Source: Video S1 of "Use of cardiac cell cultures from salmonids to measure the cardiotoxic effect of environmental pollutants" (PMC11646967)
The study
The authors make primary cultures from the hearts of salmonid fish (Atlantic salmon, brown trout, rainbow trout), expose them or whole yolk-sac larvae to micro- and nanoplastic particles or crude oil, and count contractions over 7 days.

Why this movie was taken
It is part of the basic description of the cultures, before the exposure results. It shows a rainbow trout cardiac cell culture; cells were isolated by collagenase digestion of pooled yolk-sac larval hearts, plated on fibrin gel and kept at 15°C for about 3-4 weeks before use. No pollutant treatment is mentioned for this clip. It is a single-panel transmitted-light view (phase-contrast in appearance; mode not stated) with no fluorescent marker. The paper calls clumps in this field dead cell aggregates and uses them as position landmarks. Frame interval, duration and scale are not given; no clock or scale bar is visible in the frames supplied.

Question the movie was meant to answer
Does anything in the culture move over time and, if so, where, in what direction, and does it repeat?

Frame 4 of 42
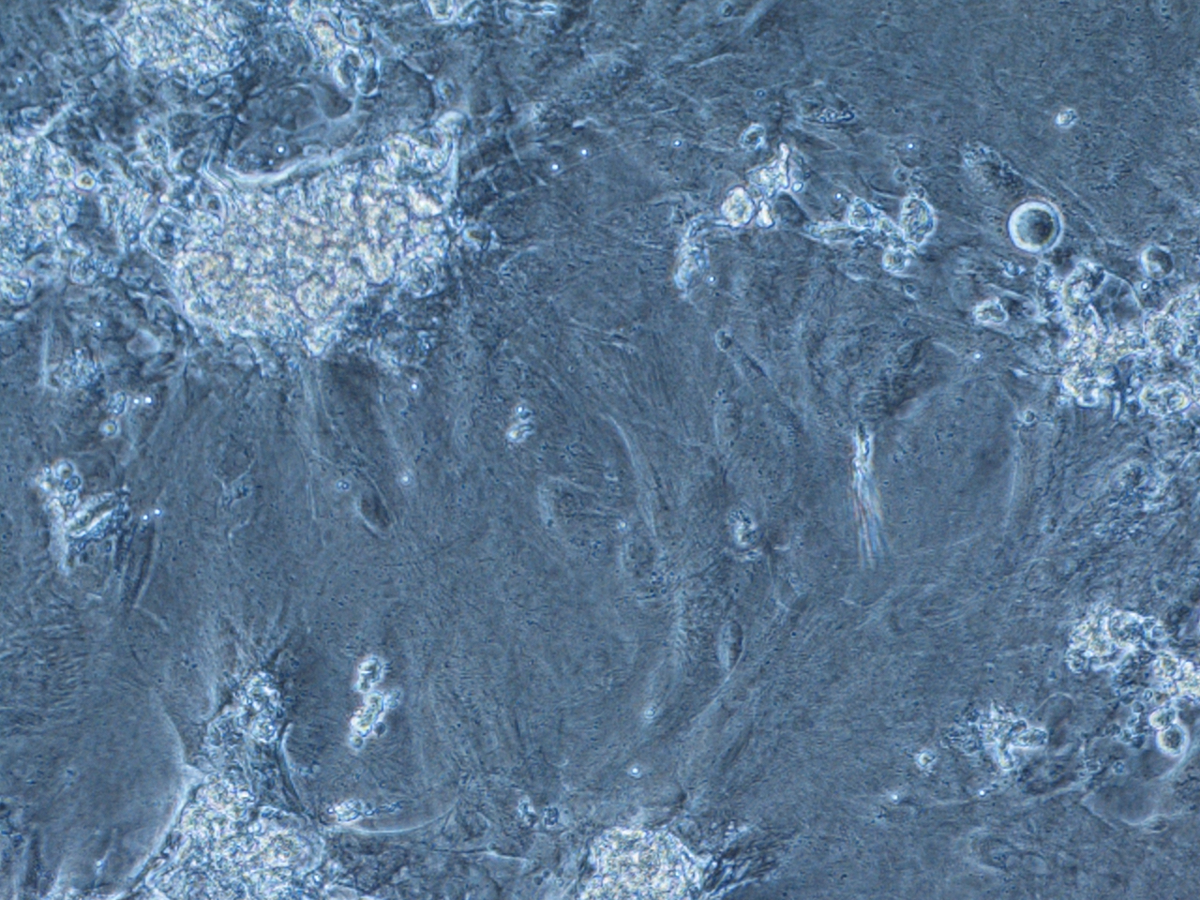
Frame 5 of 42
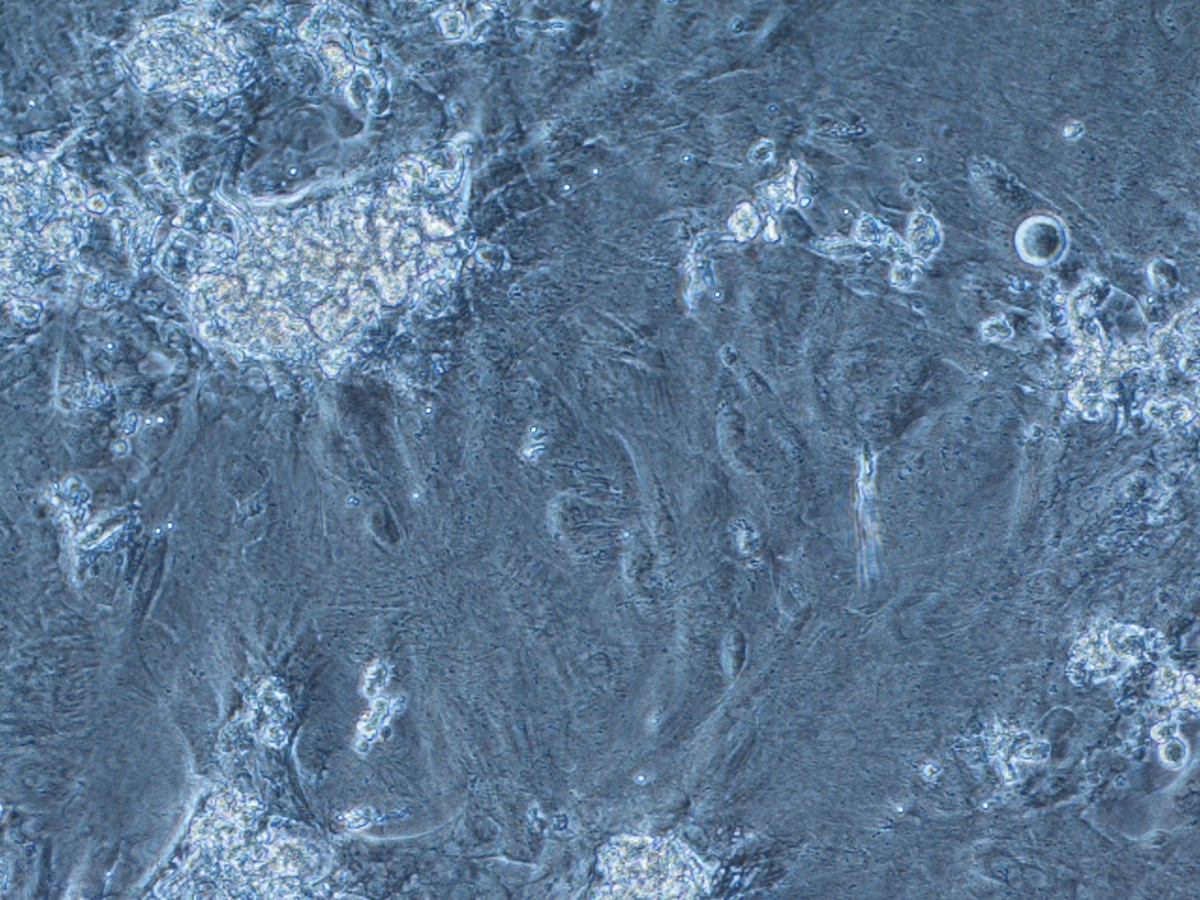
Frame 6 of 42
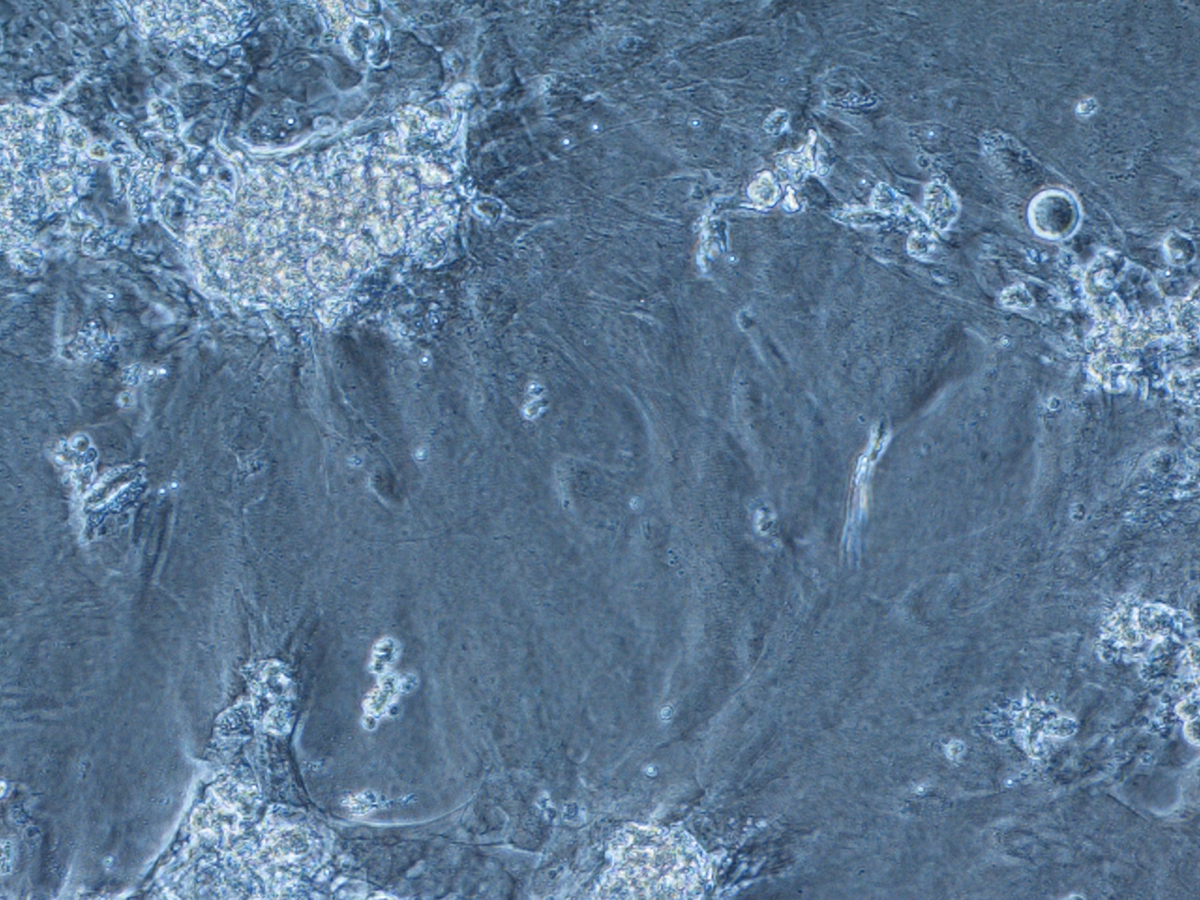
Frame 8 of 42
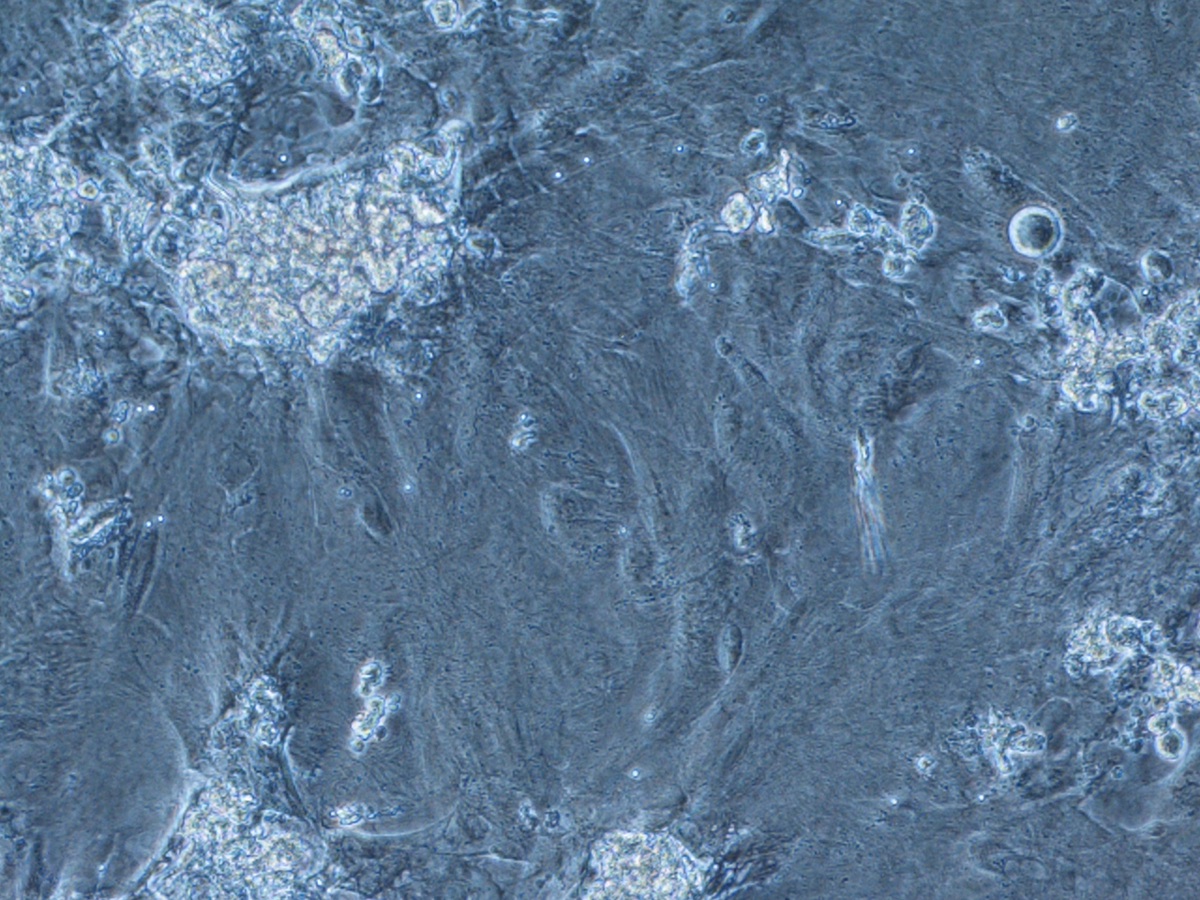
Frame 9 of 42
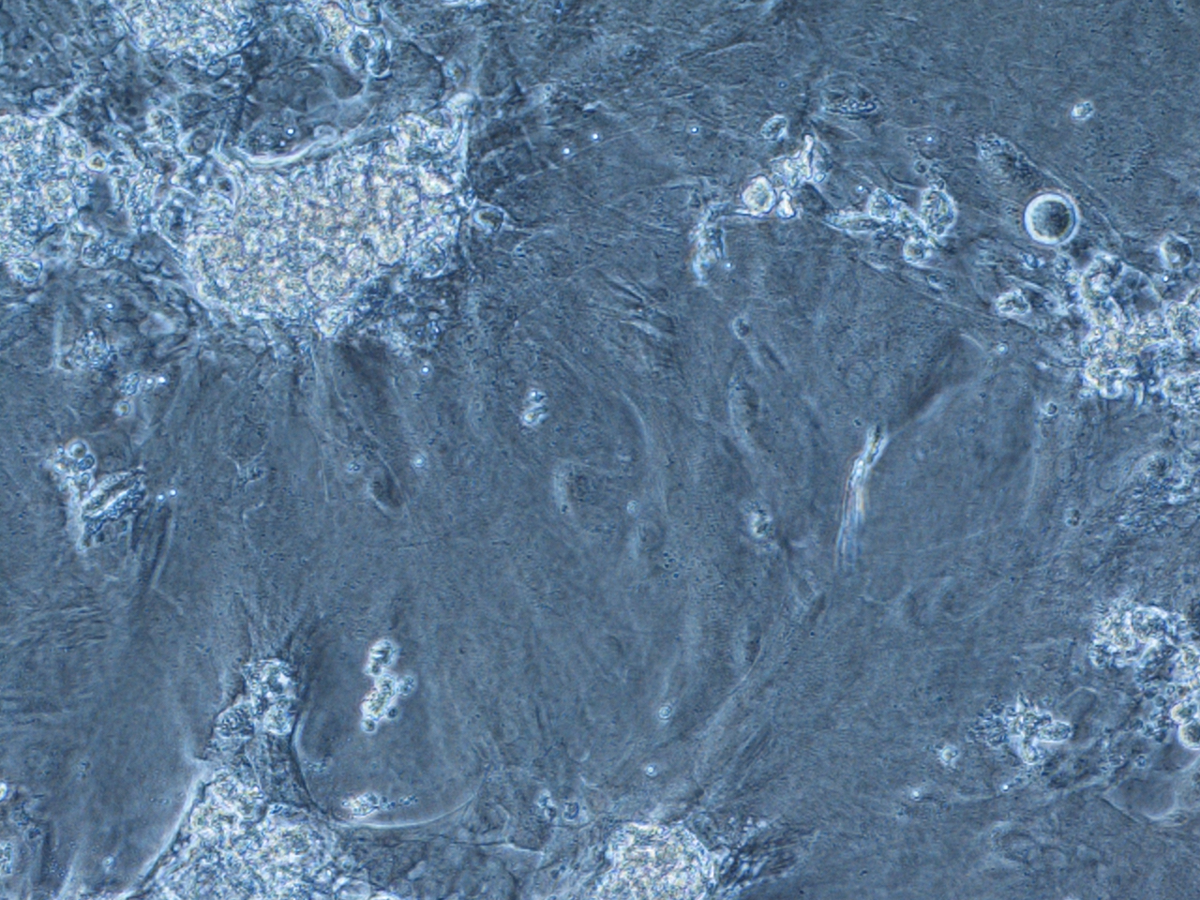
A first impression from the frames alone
Sheet points travel around a loop: the sideways pull comes and goes before the pull toward the lower clumps. Shown: in frame 4 the field shifts sideways and the main gap narrows. In frame 5 most of the sideways shift is lost while the gap closes further, and frame 6 is almost at rest. In the second beat, frame 8 has both components, while frame 9 has largely lost the sideways one with about a third of the gap shortening left. A single source pulling an elastic sheet in step would move each point out and back along nearly one line. Inference: at least two differently oriented contractile groups probably act in sequence, or one activation wave crosses cells of different alignment. Viscoelastic fibrin could contribute, but delay that differs by axis would also need an anisotropic material. A one-spot motion count would miss this.

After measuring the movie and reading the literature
Beating trout heart cells move in loops
In one movie of cultured trout heart cells, the sideways pull of each beat fades before the downward pull, so the sheet moves in a loop, probably because tissue outside the picture and cells inside it pull slightly out of step.

What pulls the sheet was not tested. There is one movie, with no calcium, force or wider view, and a check added late weakened my case: ridged texture in contracting cells mostly follows local squeezing, so it cannot by itself separate active contraction from passive compression.

What is seen is firm. The cells sit on soft fibrin and beat six times, in three pairs. In all five beats that can be tested, the sideways part of the field's shift falls faster than the downward part from the outward frame to the next. From frame 4 to 5 the large aggregate goes from 12.6 px left to 1.3 px right while its gap to the lower clump closes further, from 29 to 42 px. Frames 22 and 23 have nearly equal gap shortening (21.9 and 22.7 px) but the aggregate is 13.7 px left in one and 0.4 in the other. Late in relaxation, when only a few pixels of shift remain, the sideways share rises again.

All 236 tracked points loop the same way, but about 97% of the loop area vanishes when the mean shift is removed, leaving one dominant deformation pattern. That nearly meets the reader's refutation test for local sequence. The common shift is beat-locked, and the single onset frame, 18, shows it arriving first: 3 px left and slightly up, largest at upper left, with texture inside the rest range. Its non-rigid part is not a small copy of the peak pattern (cosine -0.34). I infer a source outside the view, from one frame in six beats.

Inside the view, some regions are out of step. The right dark cell leads the upper middle on the way out and trails it next frame in 5 of 5 beats; local strain agrees in the matched pair 22/23. Lower-left strain and lower-right texture show almost no difference, and one further contrast holds in 4 of 5 beats. Out-of-step pulling is the best reading, at about 65%; uneven gel lag remains a real rival.

The paper shows the vertical gap closing in two frames and marks contracting areas; otherwise it counts beats. Human heart-cell sheets already show different order and direction of contraction and relaxation (PMC7511828) and regional differences from unequal neighbours (PMC9299844). What remains new is a loop, mostly whole-field drag, in one trout culture on fibrin: a modest new case of a known kind.

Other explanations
Gel lag (viscoelastic or uneven fibrin, one synchronous source), about 18%. For: texture mostly tracks local strain, so passive squeezing is possible; 0.8-1 px unrecovered between paired beats. Against: the onset field is not a scaled copy of the peak field, cosine 0.19 over all and -0.34 for non-rigid parts, but that is one frame. Not modelled.
Travelling activation wave across the view, about 12%. For: regional order in 5 of 5 beats. Against: pull comes from the left while the right is among the early regions. Not testable at 2-3 frames per beat.
Camera, dish or stage motion, about 4%. For: common part nearly rigid, no fixed reference in view. Against: locked to 6 of 6 beats, repeats to 0.3 px, onset shift has a spatial gradient.
Tracking error or splicing, under 1%: motion visible in raw frames, no duplicate frames.

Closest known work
Nearest: PMC7511828 (opened, passages). Motion vectors of human stem-cell heart sheets: mechanical onset does not follow electrical order, relaxation motion is greatest centrally, passive stretching suggested, directions depend on pacing site. Left as new: same-handed point loops made mainly of a whole-field shift, in trout cells on fibrin; n = 1 movie.
PMC9299844 (opened, passages): human heart-cell monolayers with regionally different, beat-stable contraction profiles from unequal neighbours on rigid surfaces, simple twitches on gel. Differs: scalar motion measure; here the sheet is on fibrin.
PMC6895104 (opened, passages): image-correlation maps of contraction origin, synchrony and spread; no loops in passages read.
PMC11976189 (opened, passages): trout heart cultures of this type, contraction noted, not mapped.
PMC6224482, PMC3984432, PMC5874032: search results only, not opened.

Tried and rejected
Tracking with a 44 px search missed the aggregate at peak in frame 5; redone with 64 px. Texture in fixed boxes was contaminated by motion; replaced by texture followed with the tissue (a check was a syntax failure). Loops as mainly local deformation: rejected. Texture as independent evidence of active contraction: withdrawn after the equal-strain test, where only upper middle (+0.24 to +0.46 in frames 23, 33, 9, 37), lower left (+0.14 to +0.32) and right gap (-0.06 to -0.15) or lower right (-0.09 to -0.17) depart from strain. Beat pairing does not explain the loop; frames 4 and 32 match but 5 and 33 differ, so frame spacing or relaxation is uneven and no times are given. A reproducible upward drift of about 0.3 px before 3 of 3 pairs (frames 3, 17, 31) is noted, not interpreted.

